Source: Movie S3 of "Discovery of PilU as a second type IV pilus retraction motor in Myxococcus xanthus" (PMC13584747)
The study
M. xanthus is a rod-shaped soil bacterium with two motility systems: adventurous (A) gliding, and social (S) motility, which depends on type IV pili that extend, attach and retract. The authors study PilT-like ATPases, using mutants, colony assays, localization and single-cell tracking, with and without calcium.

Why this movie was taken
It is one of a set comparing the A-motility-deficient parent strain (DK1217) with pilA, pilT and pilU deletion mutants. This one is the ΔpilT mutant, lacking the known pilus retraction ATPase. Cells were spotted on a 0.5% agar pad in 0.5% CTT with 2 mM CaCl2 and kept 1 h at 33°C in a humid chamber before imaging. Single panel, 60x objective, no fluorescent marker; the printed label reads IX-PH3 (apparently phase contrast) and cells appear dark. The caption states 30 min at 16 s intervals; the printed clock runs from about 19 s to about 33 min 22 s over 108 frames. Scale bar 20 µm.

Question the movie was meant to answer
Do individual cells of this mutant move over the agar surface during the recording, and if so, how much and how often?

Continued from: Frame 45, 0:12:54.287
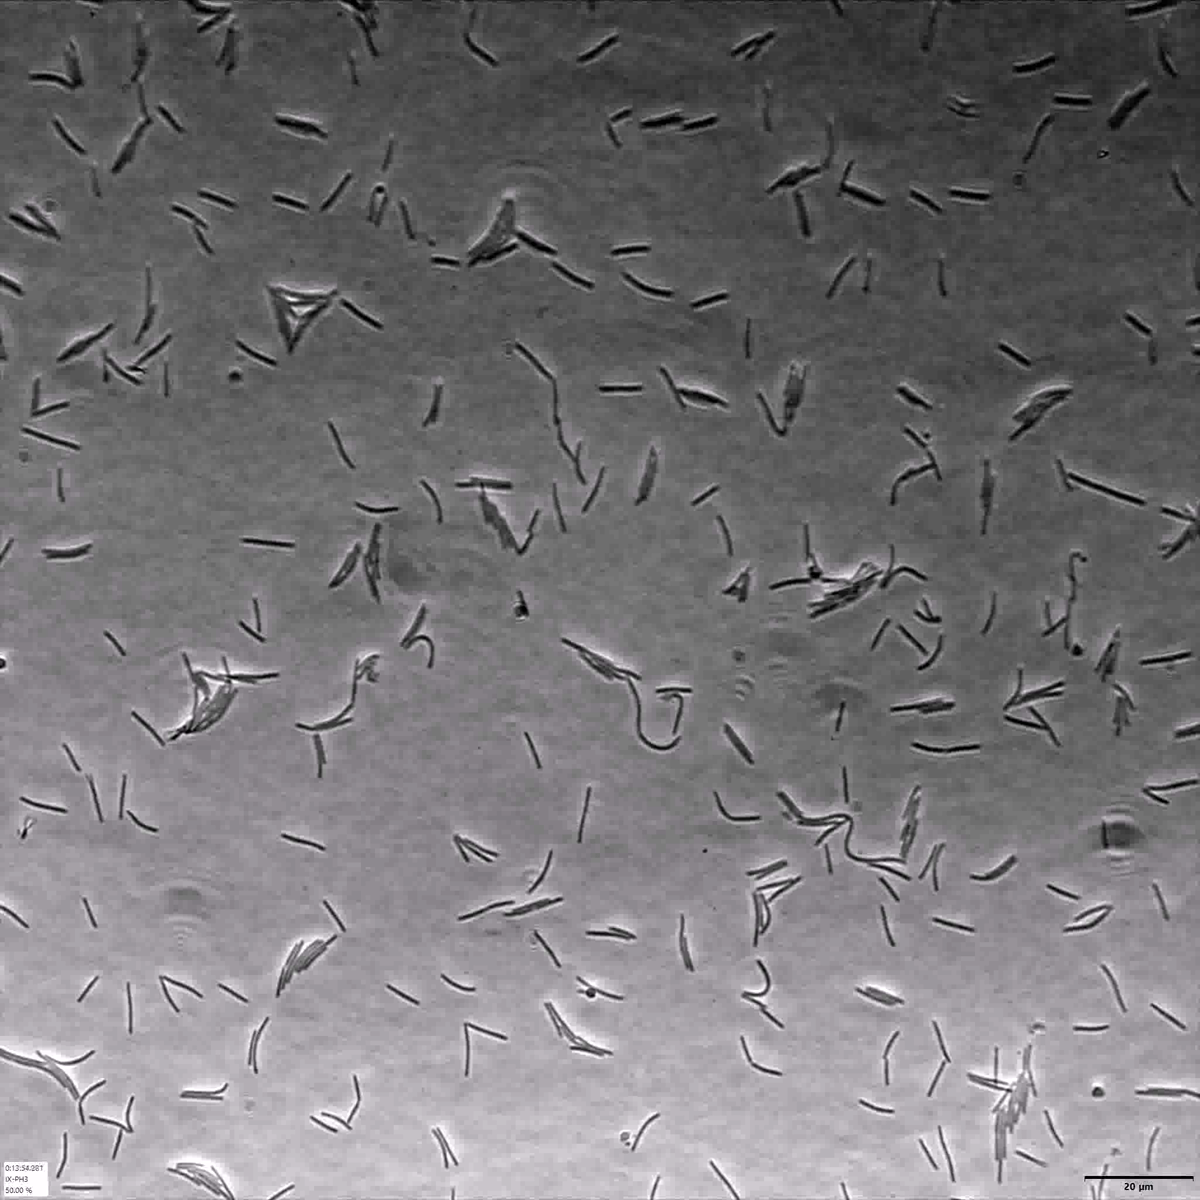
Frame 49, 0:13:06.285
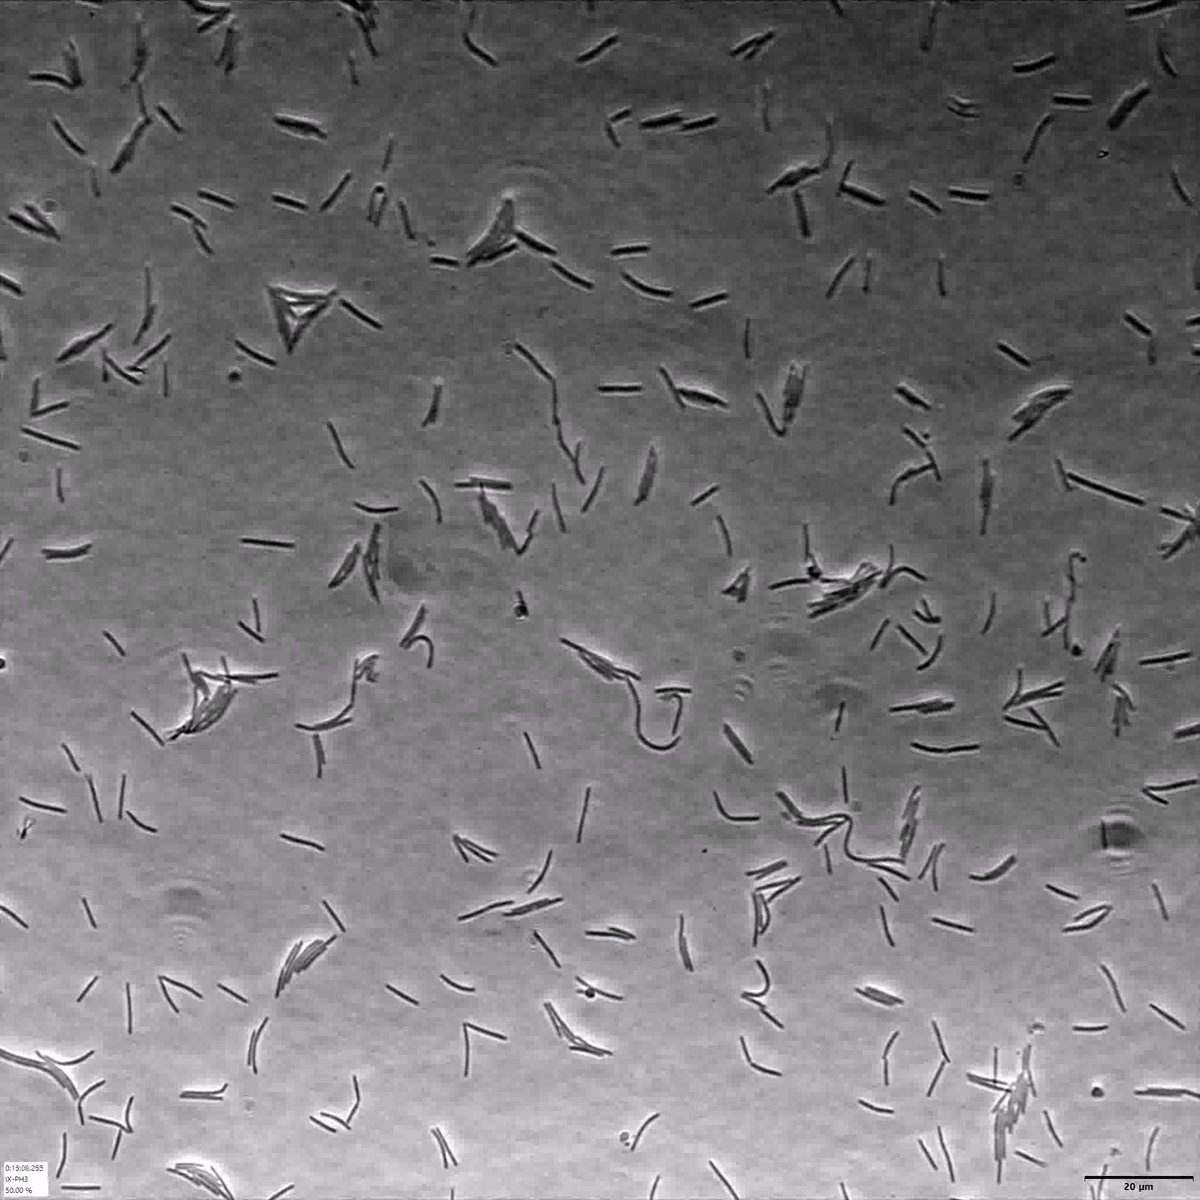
The ΔpilT cells remain in place through another 72 s, with no sign of even a brief pull that later reverses. The hooked chain, the lone rods around it and the crowded bundle nearby return the same positions and bends at every step. A tug that relaxed fully between exposures could be missed, but cells held this firmly would more likely stay displaced after a real pull.

In other work, ΔpilT *M. xanthus* forms far more pili than its parent because assembly continues without normal disassembly (PMC8833165). Here such unretracted fibres may add anchor points, but they are probably not needed for the holding: in the companion recording the ΔpilA strain, which makes no pili, stays just as still. Adhesion of the cell body or the film of liquid could hold both strains.

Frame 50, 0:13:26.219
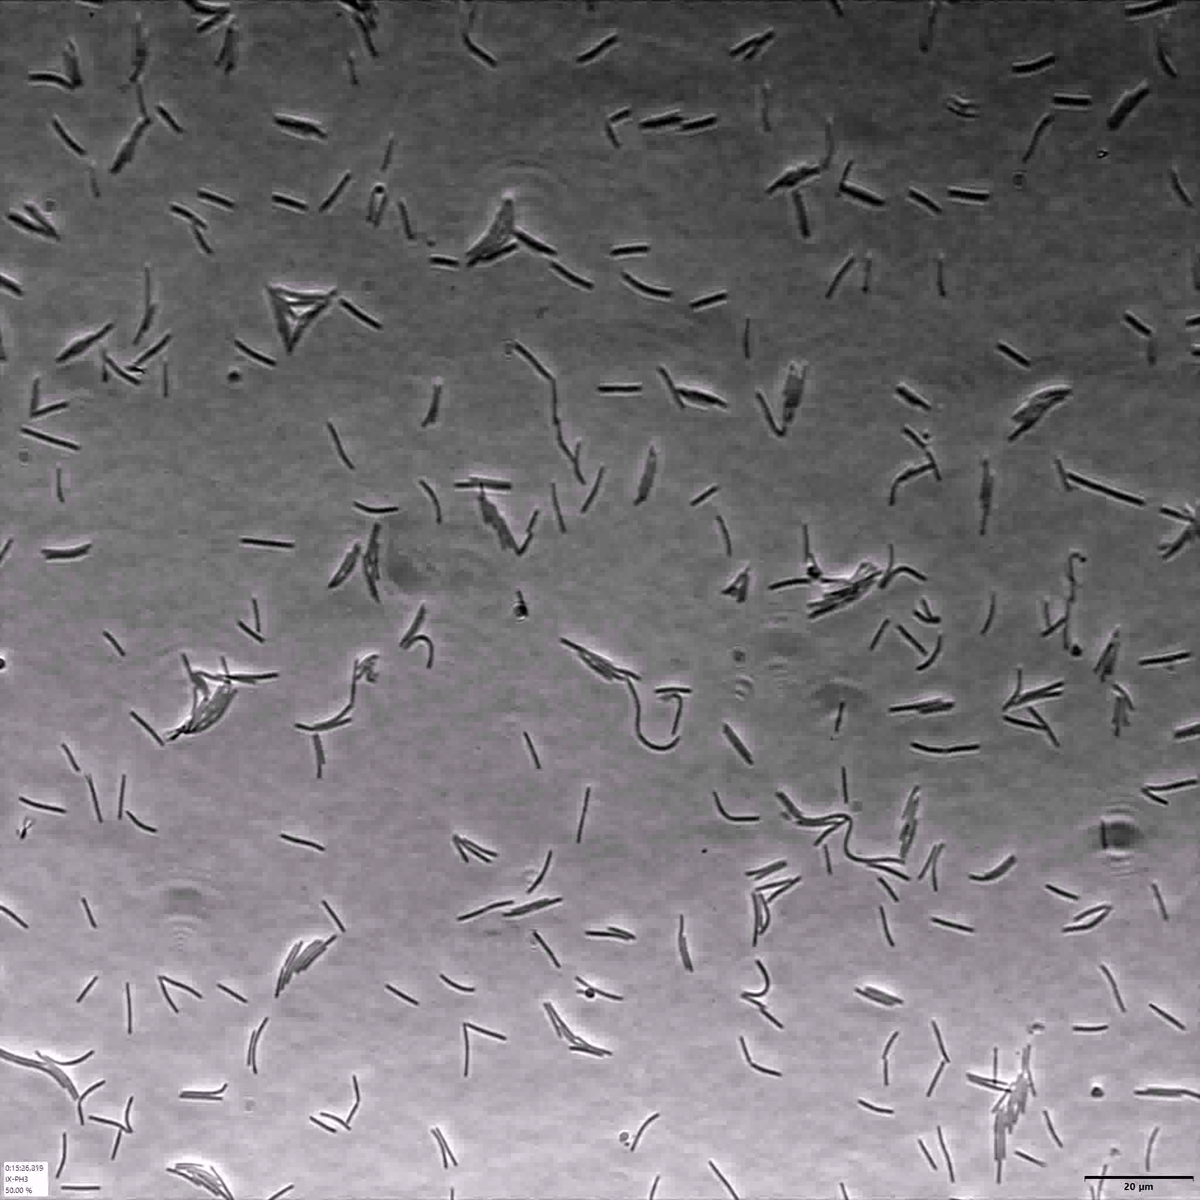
The ΔpilT cells show no visible movement over this roughly 20 s step. The lone rods, the V-shaped pairs joined at their poles and the splayed bundle all keep their positions, angles and contacts. The pole-to-pole pairs are informative because a pilus pulling from the joined end should close, open or slide the V, yet none changes its angle.

The printed clock reads about 15:26, so close to half the recording has passed. More than a hundred separate cells or groups are in view and none has clearly travelled in the frames compared. If even a few percent of cells could start a sustained run in this time, some should have shown it. Any leftover retraction by another ATPase is therefore probably rare, delayed or too weak to free cells from the surface. The second half still has to test the first two possibilities.

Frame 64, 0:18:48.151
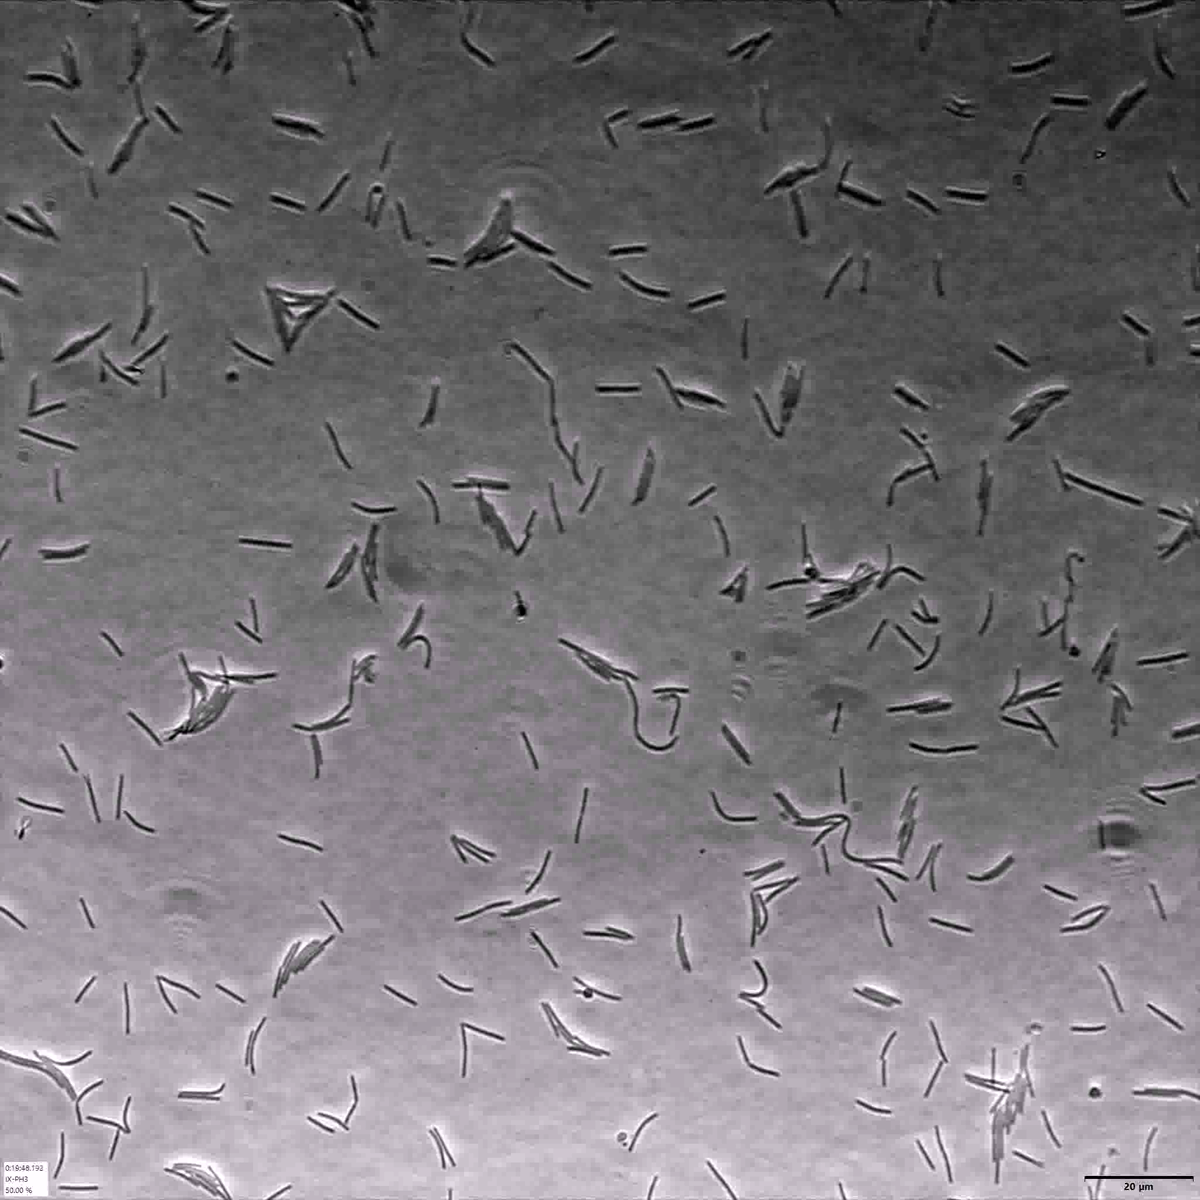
The ΔpilT cells still make no journeys of their own as the recording approaches 20 minutes. Lone rods, the hooked chain and the splayed bundles keep their shapes, and the whole field shifts together by only about 0.4 µm. The printed clock appears to read about 19:48, so this interval lasted roughly 4 min 20 s, and any resting period before movement would now have to be longer than many normal reversal cycles.

Loss of PilT need not abolish pilus retraction completely. In other bacteria, such as *Vibrio cholerae*, some pili still retract without PilT, but more slowly and with less force. If *M. xanthus* has a similar weak process here, perhaps through another PilT-like ATPase, it probably does not overcome the adhesion and film forces holding whole cells. Pili could therefore shorten without moving a cell, which phase contrast cannot detect.

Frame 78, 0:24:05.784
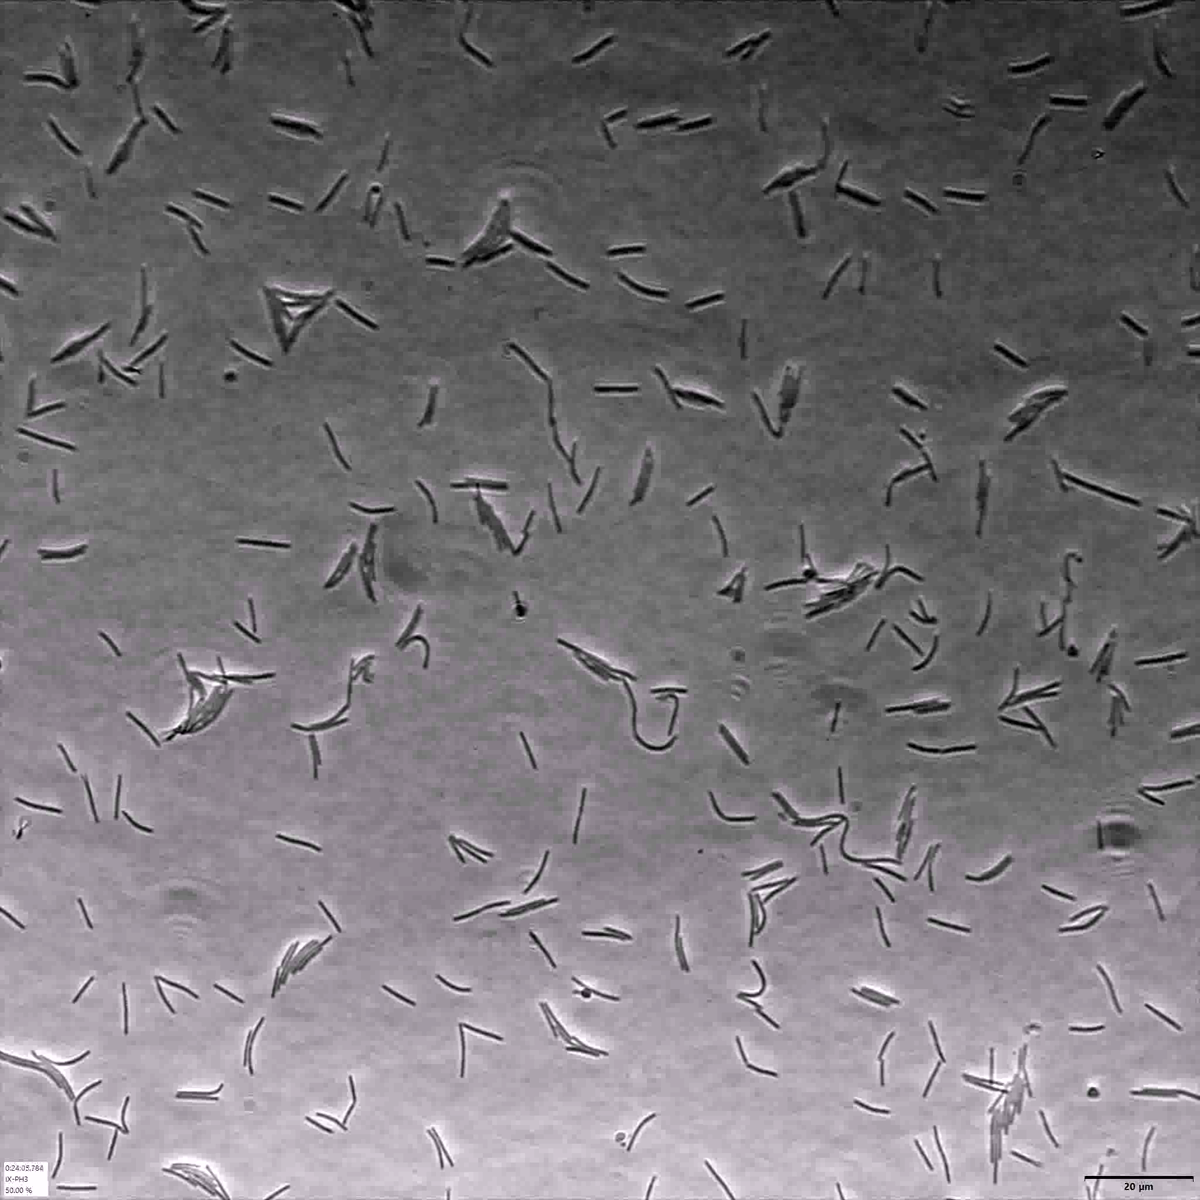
The ΔpilT cells still hold their ground at about 24 minutes. Over these last 4 min 18 s, isolated rods, V-shaped pairs and the hooked chain keep the same spacing and bends, and all share a shift of about 0.3 µm with particles on the agar. No delayed run has begun.

The long record also limits slow pulling. A weak motor that retracted pili steadily should add up small displacements until cells separate or chains straighten. After the shared drift is set aside, more than a hundred cells and groups have shifted by a median of only about 0.05 µm since the start, and none by as much as 0.5 µm. That is under 0.02 µm per minute, around one percent of typical S-motility speed or less. If another ATPase retracts pili, its pulls are therefore too weak, too rare or too poorly coordinated between fibres to produce net travel.

Loss of PilT remains the simplest explanation. In the companion recording with the same agar and calcium, many parent cells, some of them isolated, travel micrometres within about a minute, so this kind of pad does permit movement.

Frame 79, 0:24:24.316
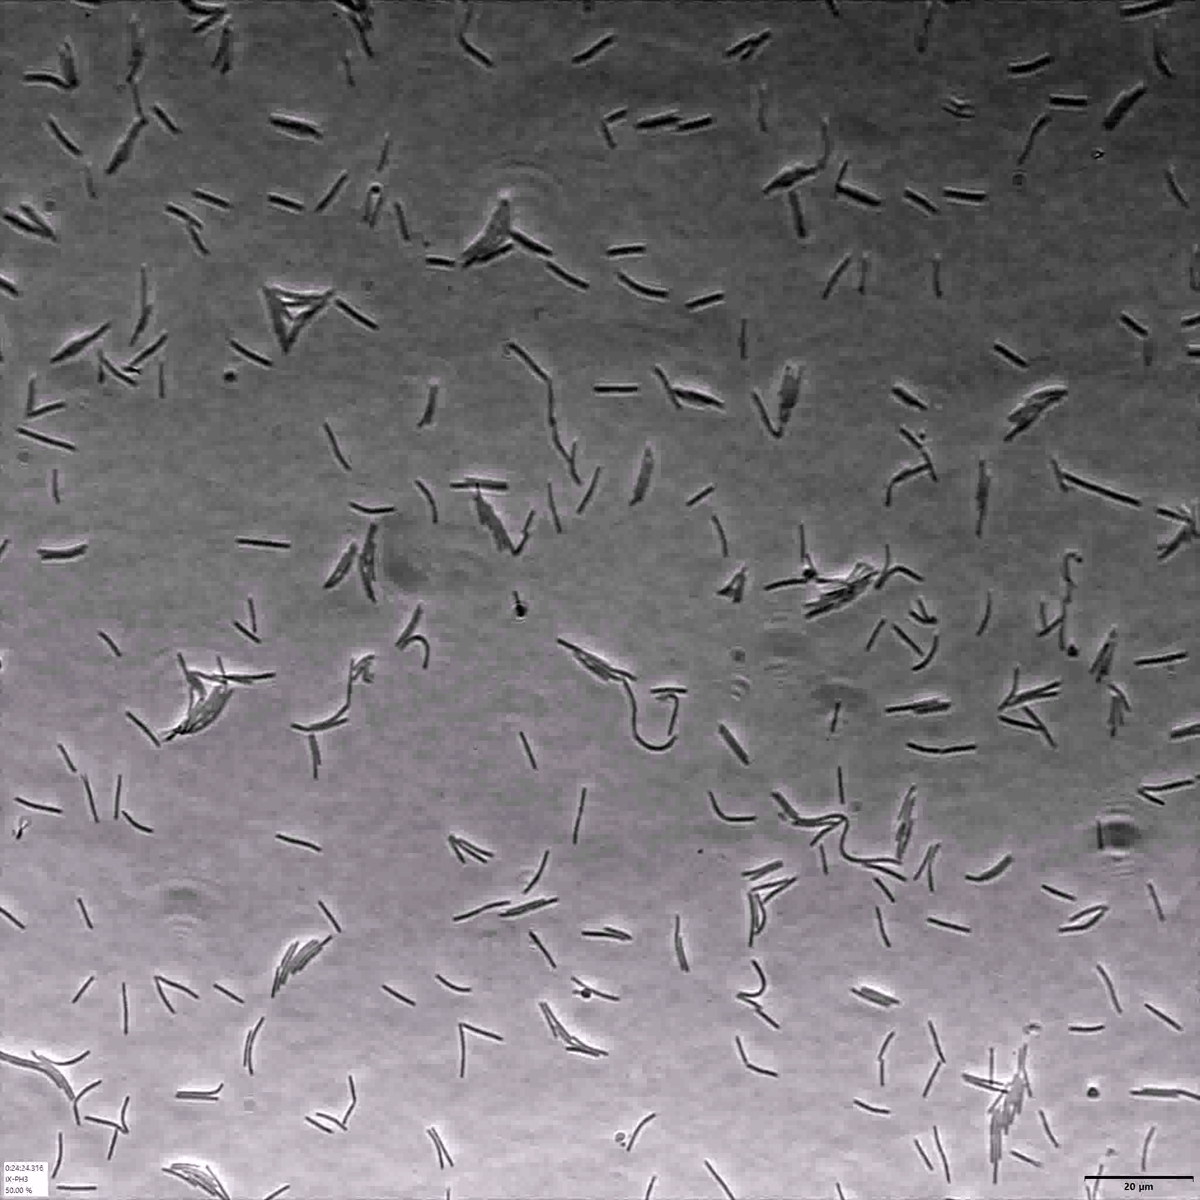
The ΔpilT cells show no visible movement over this 19 s step, so there is still no sign of a pilus pulling a cell forward. Lone rods, the S-shaped chain and the bundle touching its end keep their positions, bends and contacts.

The kinked end-to-end pairs are also unchanged. Some may be sister cells from a recent division and others may simply have settled pole to pole; one frame pair cannot tell. In motile *M. xanthus*, each partner could be pulled away by pili at its outer pole, opening a gap or changing the kink, but neither happens here. The pairs therefore probably stay together because nothing pulls strongly enough to separate them, whatever first brought them into contact. This short step adds little to the longer record, but it agrees with lost or ineffective retraction and firm surface holding.

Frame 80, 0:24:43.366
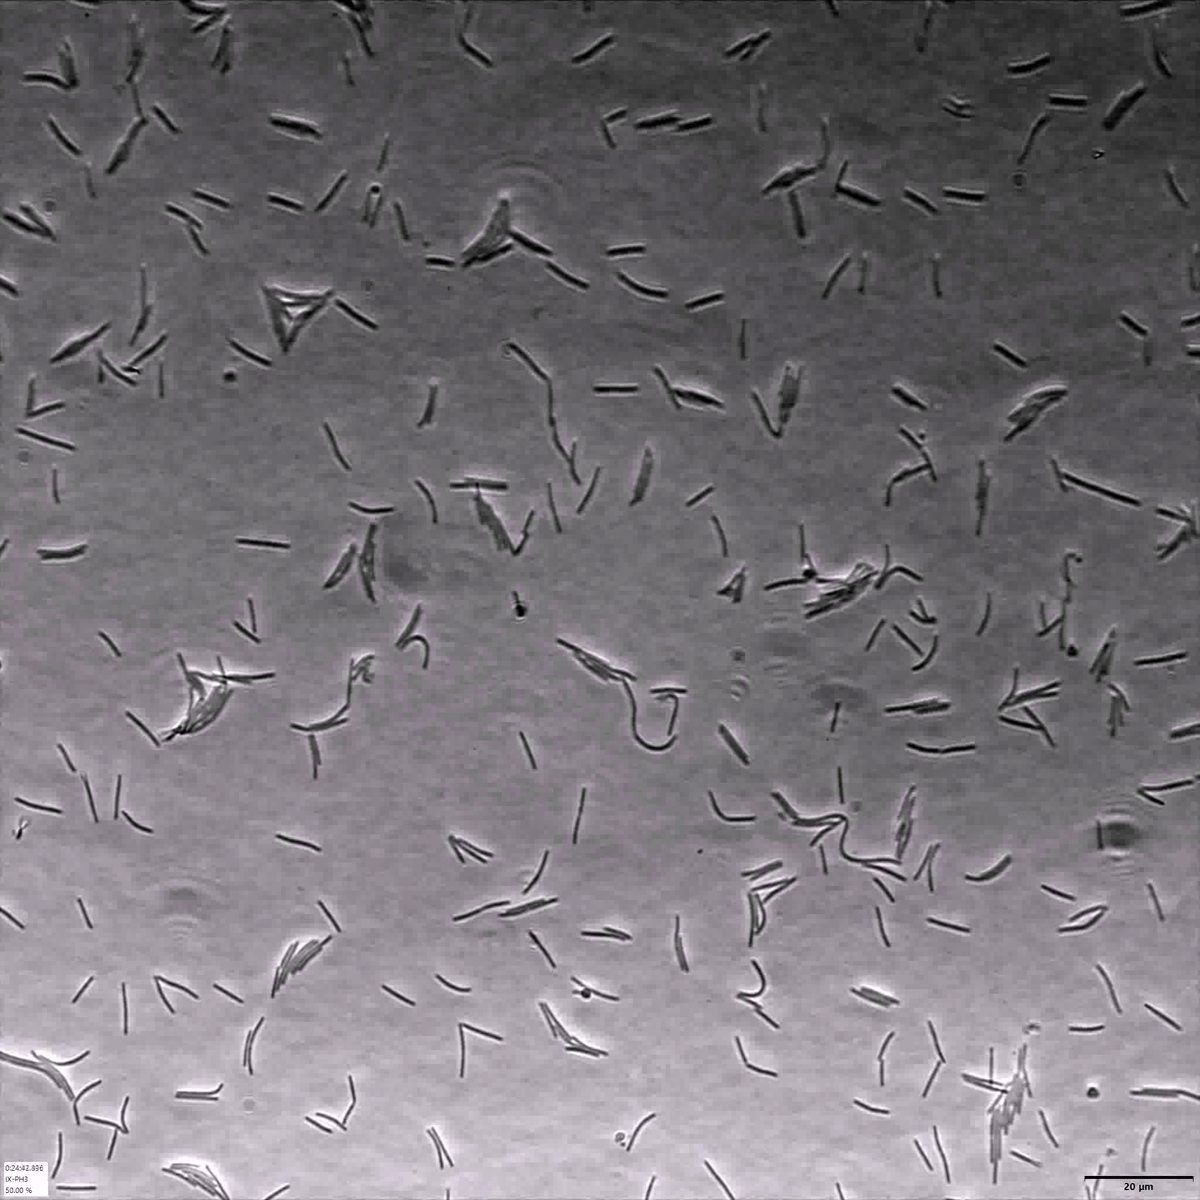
The ΔpilT cells show no visible movement across this 19 s step, and no late run has begun. The triangular group is a useful example because its cells meet near their ends around an open space, so pili from their poles could easily reach a neighbour's surface. Effective retraction might drag these cells into closer side-by-side alignment or pull one away, yet the gap keeps its shape and the cell touching one corner stays put. The lone rods nearby, with no neighbours to hold them, are just as still.

The shared stillness of grouped and isolated cells suggests that cell-to-cell cohesion is not the main restraint. Lost or ineffective pilus retraction, probably combined with surface holding, fits both, but this short step cannot separate those causes or show whether pili are present.

